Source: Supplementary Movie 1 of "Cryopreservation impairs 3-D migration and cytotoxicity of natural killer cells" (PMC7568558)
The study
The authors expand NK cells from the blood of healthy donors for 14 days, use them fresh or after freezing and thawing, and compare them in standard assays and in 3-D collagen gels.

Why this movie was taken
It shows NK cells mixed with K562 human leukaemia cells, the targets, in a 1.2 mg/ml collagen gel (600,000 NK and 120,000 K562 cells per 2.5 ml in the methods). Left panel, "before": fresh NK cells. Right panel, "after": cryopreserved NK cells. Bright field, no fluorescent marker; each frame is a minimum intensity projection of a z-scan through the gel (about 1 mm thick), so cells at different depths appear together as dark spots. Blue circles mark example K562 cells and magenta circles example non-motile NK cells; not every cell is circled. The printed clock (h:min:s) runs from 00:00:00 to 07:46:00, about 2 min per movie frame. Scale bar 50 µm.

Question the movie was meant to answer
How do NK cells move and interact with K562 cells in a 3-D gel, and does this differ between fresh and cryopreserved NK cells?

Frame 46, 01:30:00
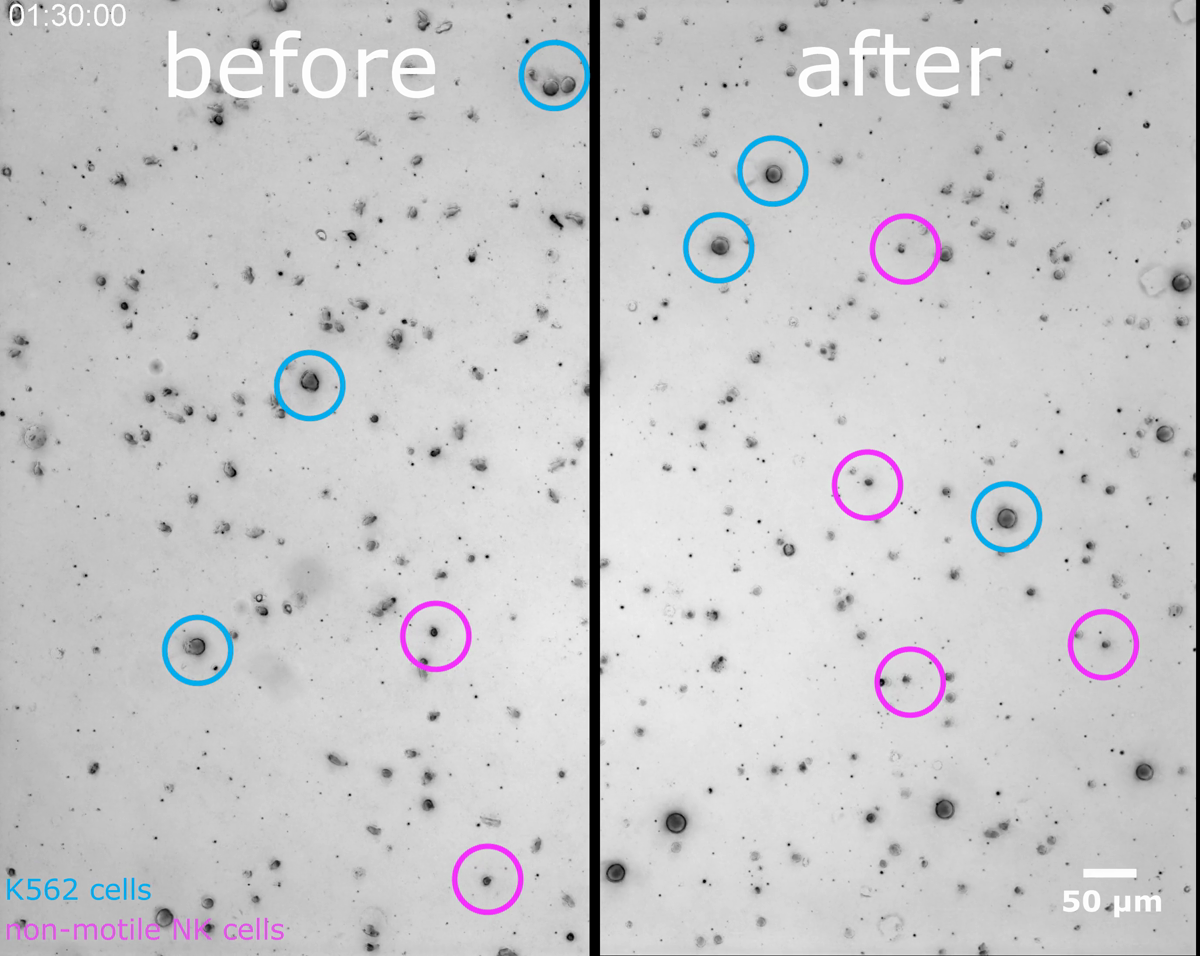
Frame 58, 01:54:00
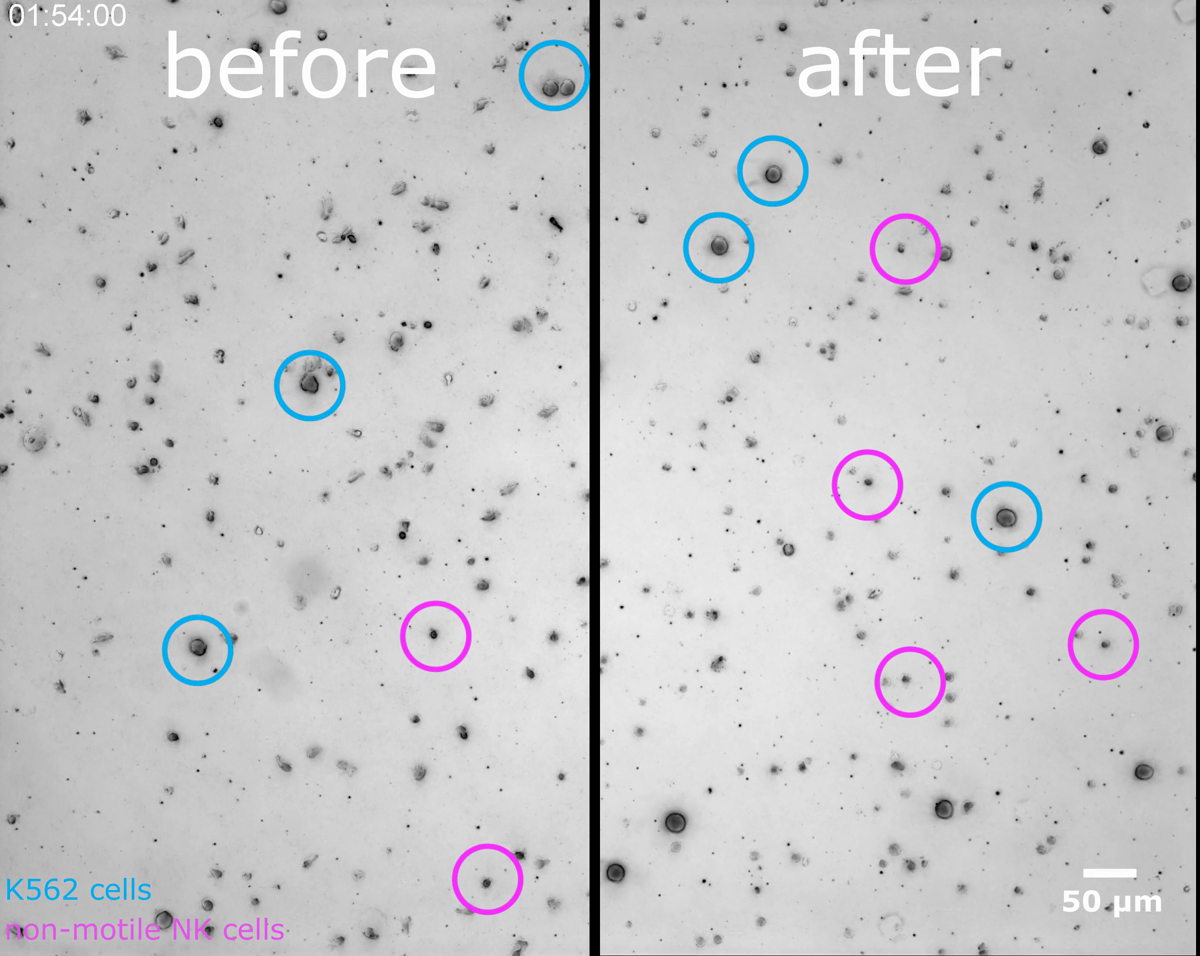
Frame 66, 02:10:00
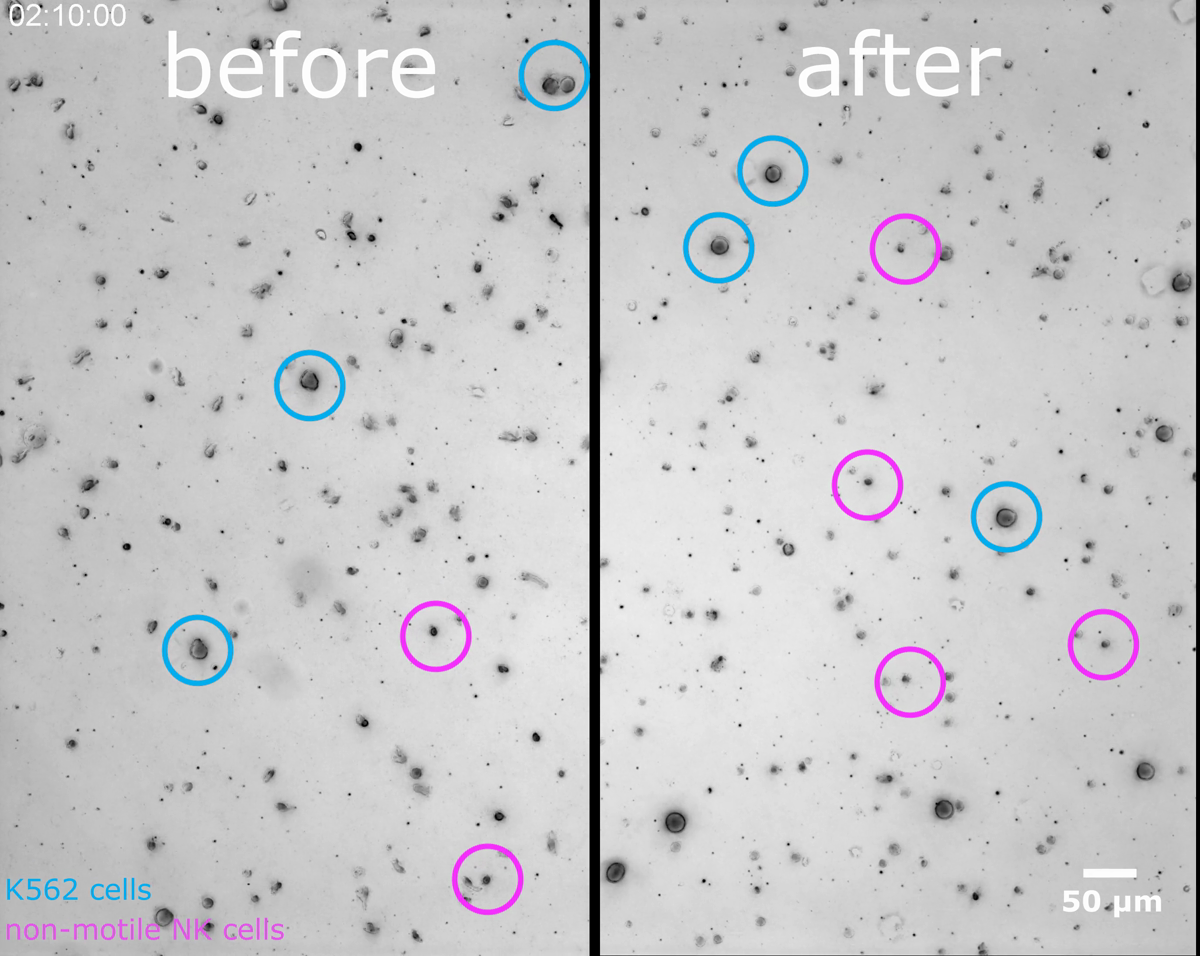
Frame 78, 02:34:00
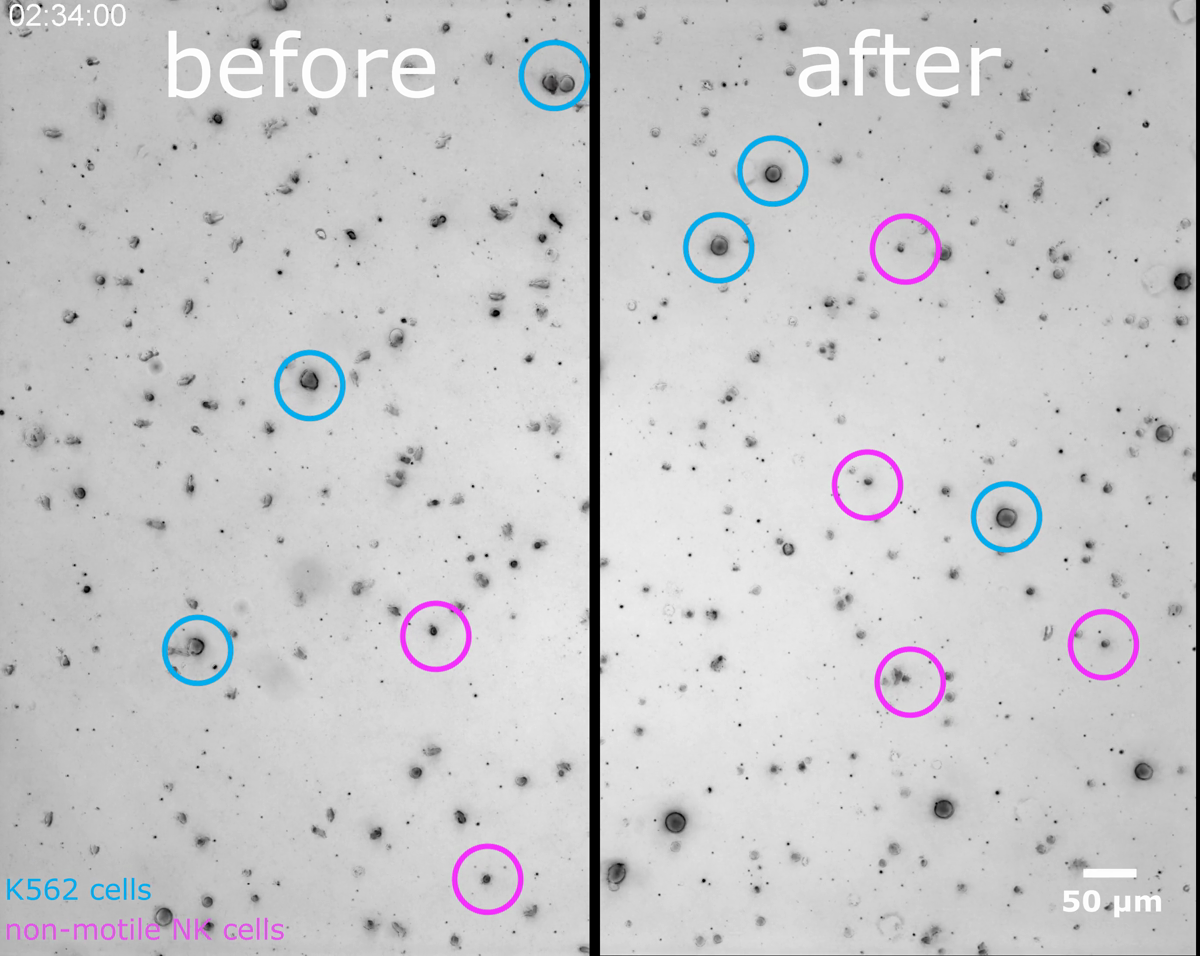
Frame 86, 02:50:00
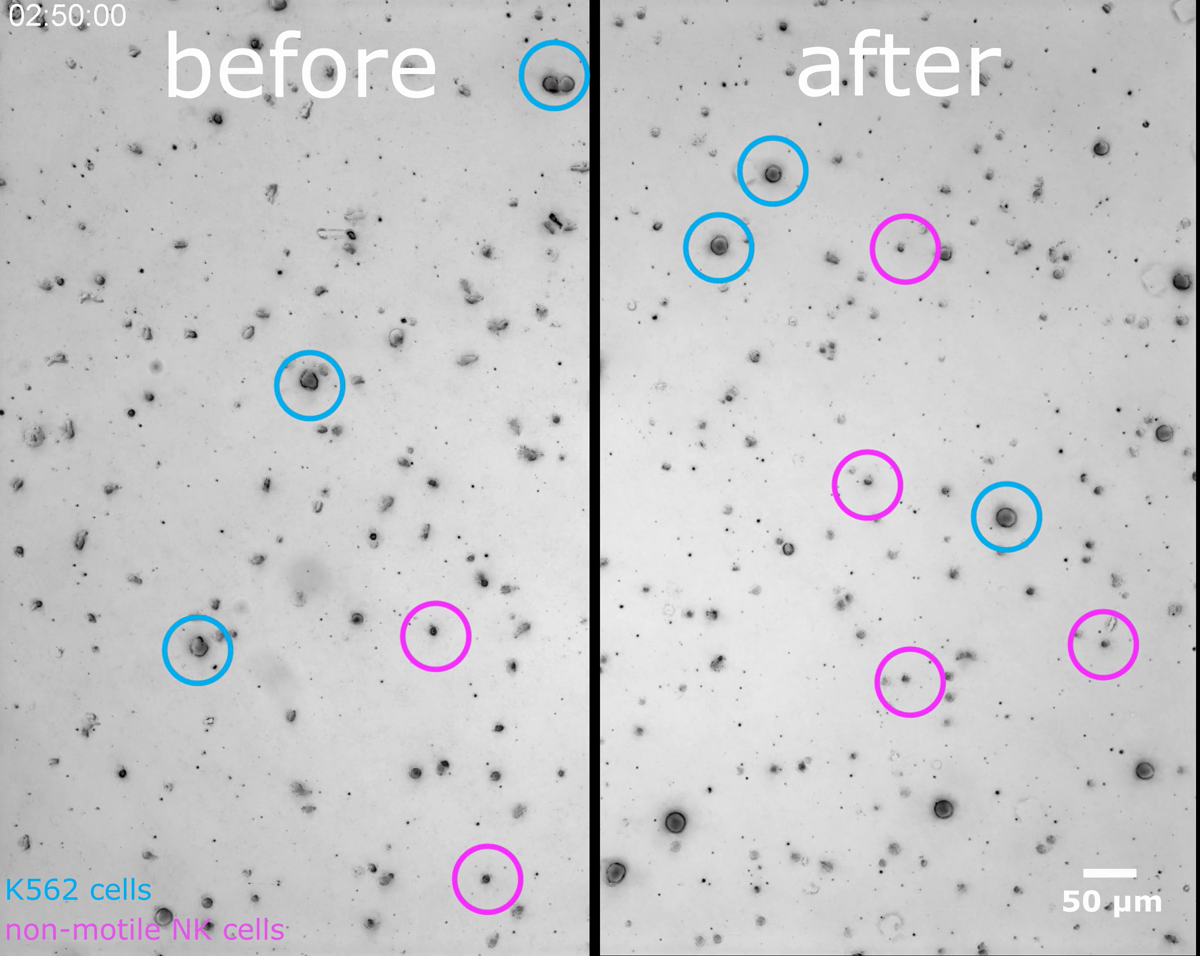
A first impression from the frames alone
One target changes shape for more than six hours after an NK visit without dying or dividing. Seen: the target is round until an NK visit near 1:16. It then keeps switching between pear, oval, pointed, notched and rounded outlines until 7:46, usually without a separate NK cell beside it, and it never breaks up or makes two stable halves. Known: sublethal cytotoxic injury and mitotic disturbance can cause blebbing, and NK cells have been reported inside tumour cells as cell-in-cell structures. Inference: the options are survival with cortical blebbing after injury, a spread NK cell hidden on the surface, an internalised NK cell, or ordinary K562 motility. An uncircled thawed-panel K562 is also restless with no visible partner, which favours an intrinsic cause, but the onset after a visit is striking.

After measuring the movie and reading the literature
A leukaemia cell turns restless without dying
One round leukaemia cell in a gel with natural killer cells abruptly began changing shape every couple of minutes around the time a killer cell touched it, and kept doing so for more than six hours without breaking up or dividing, but killer cells passed it so often that the touch cannot be shown to be the cause.

What cannot be tested here comes first: there is no viability dye, no label separating NK from K562, no single planes and no NK-free gel. Cause and mechanism are therefore untested, and the finding is one cell.

A K562 cell normally sits in collagen as a nearly still sphere. The lower circled target in the fresh panel does so for 76 minutes. In frames 37-39 an NK cell runs up and overlaps its left side; from frame 40 the target is pear-shaped, pointed or notched, and it never becomes quiet again. Image change doubles, with the break between frames 39 and 40. With no NK cell in the surrounding ring it rises from 0.029 (10 pairs) to 0.079 (68 pairs); it is the same with a neighbour present and does not fade by 7:46. A cruder outline measure barely rises, so the change is clearest in the cell image and by eye. Of 12 usable K562-like cells, only this one makes a lasting switch; one is restless throughout and one is active for about two hours and recovers.

The usual fates look different. Killed targets in this movie and Movie 3 bulge and then fragment. Dividing neighbours settle as pairs.

The suggested cause is weak. Five runs of NK presence preceded the onset and only the last was followed by it; 85% of the earlier frames lie within one frame of an NK cell nearby. Overlaps at frames 19 and 29 did nothing visible, and two other intact fresh-panel K562 did not change despite NK visits. In favour, the frame-39 cell is not seen to leave in frames 40-44 and a dark crescent then travels round the edge, resembling the attached NK cell of Fig. 2d-e. A short stay is plausible; a six-hour hidden passenger is less likely but not excluded. The area step is confounded by growth already under way. Two thawed-panel cells show similar activity with no visible partner, though one is small and its identity uncertain.

The source paper partly covers this: temporary, disappearing blebs count as living, blebbing or shape change after contact counts as death or dying, and a tenth of bright-field deaths exclude the dye. A target that stays active yet intact falls between those rules. Reversible sublethal T cell damage recovers in about an hour; intrinsic blebbing in NK targets is known.

My reading: lasting cortical activity of a living target (0.65); NK contact as trigger unproved (0.35). A calcium reporter in K562, two-colour confocal imaging and an NK-free gel would decide.

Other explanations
1) NK cell spread on the surface or inside the target, about 0.2. For: no separate NK cell is seen leaving in the wide view of frames 40-44; dark crescent; area step. Against: no stable inclusion, and shapes mostly without 2-min memory (autocorrelation 0.29 and 0.02); the area step also follows from irregular outline and prior growth. A short stay, about frames 39-53, is quite possible and compatible with the best explanation. 2) Slow or arrested apoptosis, about 0.1. For: the paper's criterion calls blebbing or shape change after NK contact dead or dying. Against: no shrinkage, breakup or stillness, unlike the killed targets. 3) Disturbed mitosis, about 0.04. Against: neighbouring K562 divide into stable pairs after about 1-2 h. 4) Focus, jitter or projection artefact, about 0.01. Against: debris stays sharp and other K562 stay smooth.

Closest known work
Nearest: PMC7568558 (opened), which already says K562 in this assay can bleb temporarily and survive. Left as new: one cell whose activity does not stop for 6.4 h and which stays intact. PMC8410835 (opened, passages): T cell contacts give reversible sublethal damage, half-life 56.7 min, nuclear leakage recovering with median 49 min; differs in effector, targets and readout, and here no decay is seen and damage is not shown. PMC8323222 (opened, passages): ROCK-driven blebs and Rac1 protrusions pre-exist in some epithelial targets and bias the NK killing mode; differs as no onset in a surviving K562. PMC9016064 (opened, passages): NK cells inside liver tumour cells mostly kill the host; does not fit survival here. PMC3464457 (opened, passages): blebbing as a bright-field death sign. Search results only, not opened: PMC3824662, PMC9337749, PMC4328143.

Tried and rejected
Threshold-outline segmentation merged NK cells with targets and failed on the dividing cell at (612,875); its irregularity measure showed almost no rise. Registered image change replaced it; its tracker also slipped on that dividing cell, which was excluded. Circulating-bulge test: sign persistence 0.22 before onset, 0.10 then 0.45 after, not enough to claim rotation. First NK-proximity run failed for memory, redone on a crop. Movie 3 first load failed on file naming. Automatic scale-bar measurement found nothing, so sizes stay in pixels. The idea that coincidence with a visit is striking was rejected.

